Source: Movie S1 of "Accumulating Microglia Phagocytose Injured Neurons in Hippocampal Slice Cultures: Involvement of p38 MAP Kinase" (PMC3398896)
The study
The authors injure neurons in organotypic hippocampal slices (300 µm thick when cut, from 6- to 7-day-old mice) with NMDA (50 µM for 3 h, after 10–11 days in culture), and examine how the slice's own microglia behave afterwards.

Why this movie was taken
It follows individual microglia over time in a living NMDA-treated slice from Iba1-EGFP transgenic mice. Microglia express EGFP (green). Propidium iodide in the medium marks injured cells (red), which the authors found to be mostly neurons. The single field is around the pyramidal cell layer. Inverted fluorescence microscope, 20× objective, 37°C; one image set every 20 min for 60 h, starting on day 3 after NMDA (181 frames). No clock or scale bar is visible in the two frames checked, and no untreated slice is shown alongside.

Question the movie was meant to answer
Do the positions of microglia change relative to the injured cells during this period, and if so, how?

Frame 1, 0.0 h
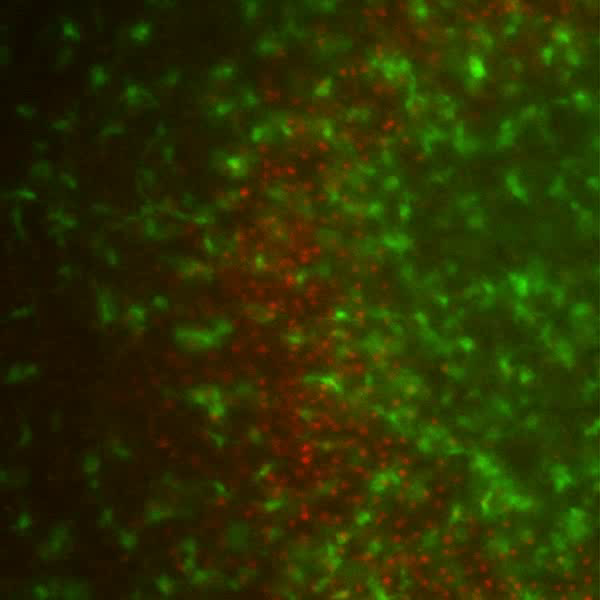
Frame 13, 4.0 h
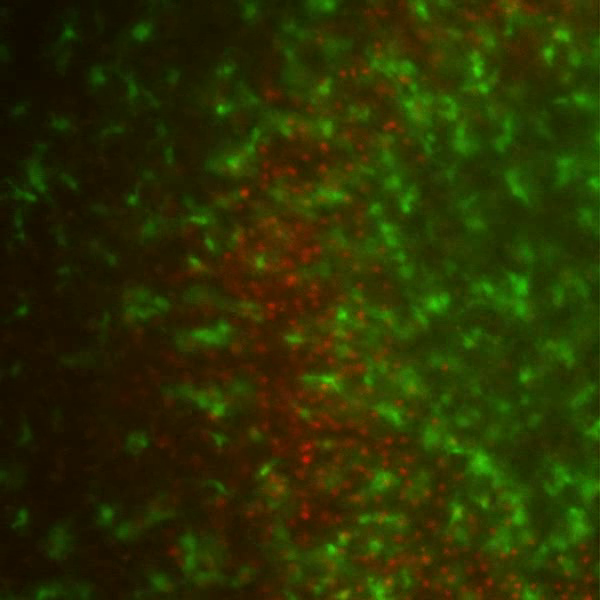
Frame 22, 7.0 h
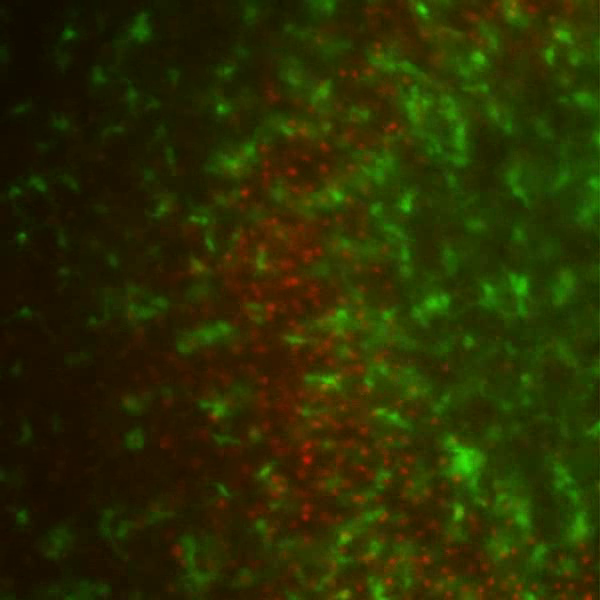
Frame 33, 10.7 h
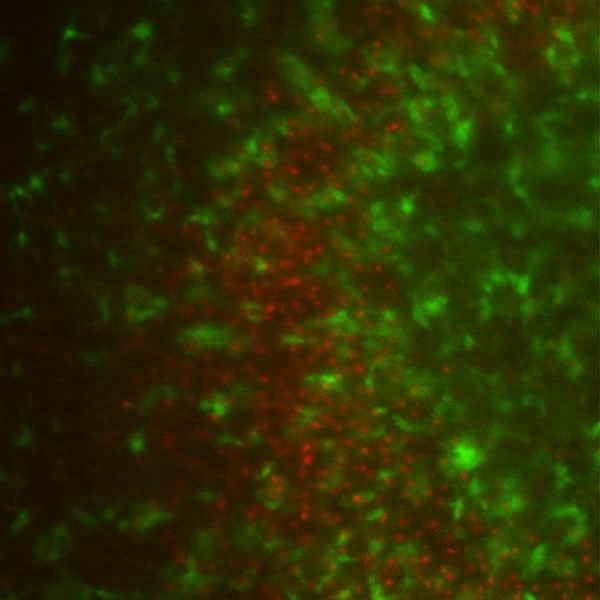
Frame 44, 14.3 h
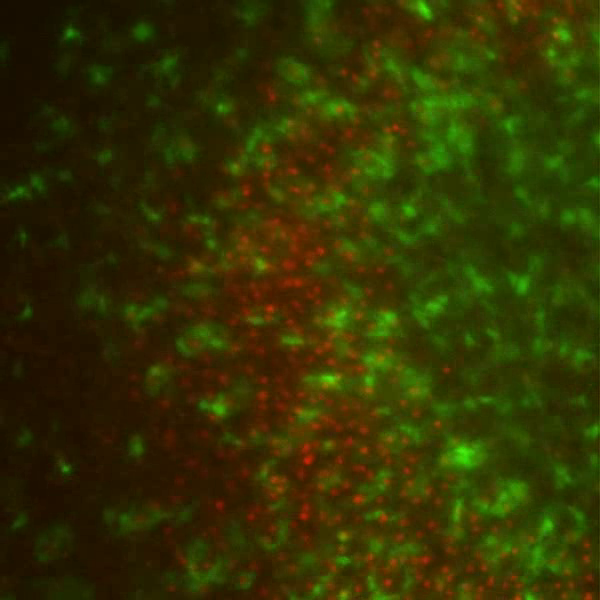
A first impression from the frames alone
One microglial site stays anchored for 60 h while the surrounding neuropil empties. Seen: an Iba1-EGFP body or small group lies at essentially the same spot on every sheet from 0 to 60 h. It stretches, compacts, links with its neighbour, dims and recovers, while its partner and most cells around it vanish or relocate. The notes follow it only to 38.7 h, but a signal is still at that spot in later images. Known: microglia and perivascular macrophages can hold stable positions, the latter along vessels. Inference: this may be a macrophage on a vessel remnant, a cell held by local debris, or a niche occupied by successive cells. Any of these would make it a non-responder beside responders to the same injury.

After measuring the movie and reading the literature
One immune cell spot persists while neighbours leave
In an injured slice of mouse brain, one bright spot of immune cells out of 21 tracked nearby stayed within about 7 micrometres of its start for 60 hours, but it may not be the same cell throughout and may simply be the slowest of many.

What cannot be tested comes first: this film cannot tell whether one cell or several held the site, nor why. What can be counted is that 1 of 21 bright green bodies in the neuropil inside the curve of the pyramidal layer is held in place for all 181 frames. Of the other 20, 12 tracks end by movement and 8 by dimming. The body at x≈520, y≈286 never strays more than 9.2 pixels, about 7 µm, from its start after drift correction, and its contrast never disappears. This count depends on settings: with a wide search the tracker is drawn away in all 3 settings tried, and with a low threshold a second site ties in 2.

The surroundings thin rather than empty. Strong peaks fall from 15 to 3, but weak ones only from 34 to 18, and green dims overall. The paper's own count at day 4 finds similar microglia numbers in stratum radiatum with and without NMDA.

The body stretches, rounds up and grows processes, which argues against a fixed speck, although a fixed core beneath moving cells is not excluded. The arch arises when a second body beside it at 7.7-9.7 h gives way to one further left that joins the partner. Near 28 h a body comes from below and merges, and total signal rises by about half; near 42 h a body separates to the left. Either could be the original. Its later shape matches the shape just before the merger, but shapes before 25 h match less well, so shape does not settle identity.

Is a special class needed? Stays run from 1 to 60 h. A simple fit predicts 0.3 to 1.1 full-length stays, depending on the fit, so the data neither require nor exclude one. One of 93 peaks in and near the layer also stays. Neighbours are more frequent here in the first 10 h, rarer at the end, and equal overall, so attraction is not supported. A vessel-held macrophage remains possible and untested.

The paper reports migration, and I found no mention of cells that stay; the spot can be seen unmarked in Fig. 3A, and Fig. 4 shows another region. The nearest paper opened, PMC12157537, describes low- and high-mobility microglia over 3 h. What is new is only the 60 h length at one site in one slice, from a paper under an Expression of Concern that I could not open.

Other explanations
These overlap with each other and with the best explanation, so they do not sum to 100%.
(1) A single cell of a distinct non-responding class: about 15%. For: unbroken track. The compact body after 42 h matches frames 76-84 (correlation 0.84-0.96). Against: the same template matches frames before 25 h less well (0.35-0.84), so shape does not fix identity; either body could have left after the merger.
(2) Vessel-held or perivascular macrophage: about 15%, untestable. For: a fainter upright body about 29 µm to the right is detected in 87% of frames at low contrast, but 20% at contrast 30. No vessel is visible.
(3) Reused niche that attracts cells: about 8%. For: three events; neighbours in the first 10 h 1.03 against 0.61 around other bright cells. Against: overall 0.39 against 0.37, and in the last 15 h 0.09 against 0.29.
(4) Static autofluorescent object: about 7%. Against: shape change, and brightening near 32-34 h. A fixed core under moving cells is not excluded: contrast at its peak pixel never falls below 36.6, the highest minimum in the field, though a crowded site at (507,456) is equal. The red reading (3.7 against 5.3±3.1, n=131 other readings) overlaps and does not decide.
(5) Held by dead-cell debris: about 5%. No bright PI body at the spot; weak red there follows the green compression pattern. Unlabelled debris is not excluded.
(6) Division at frame 86: about 10%. For: round body just before. Against: streak and body come from below, and signal rises; tracing the newcomer back failed after two frames.

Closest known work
Nearest: PMC12157537 (opened, passages; preprint): in prion-infected acute slices, microglia fall into low- and high-mobility groups over 3 h, pause minutes to hours, and the authors say this may be transient. Same: mixed movers and stayers. Left as new: one site followed for 60 h in an NMDA-injured culture.
PMC3082564 (opened, passages): rat hippocampal slice cultures without neuronal injury; on average 1.4 cells per control movie move 50 µm or more in 6 h, with heavy-tailed steps. Differs in injury, time and marker.
PMC13365027 (opened, passages): stationary and mobile clusters in young and aged acute slices over 3 h.
PMC8421408 (opened, passages): commentary on capillary-associated microglia, stationary and motile; relevant to the untestable vessel rival.
PMC4916329 (opened, passages): hyperactive axons draw microglial processes; no soma migration seen.
PMC3398896 (opened): source.
PMC4634193 (abstract opening only). Petersen and Dailey on motility in hippocampal slices is recalled from memory and not found by search.

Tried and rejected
Drift: drift-corrected displacement is 9.2 px, no better than uncorrected 8.8, so drift does not create the stability. Hub that attracts visitors: early excess, later deficit, none overall. Red signal: inconclusive, not evidence either way. Shape template for identity: inconclusive. Tracing visitors: the arriving body could be followed back only to frame 85, the departing one is printed to frame 151. Consecutive-patch correlation is high (median 0.98) but drops at frames 25, 31 and 85 (0.78-0.91), the times of visitor events, so continuity is weakest where identity matters. Repeat in Movie S2: field not suitable.

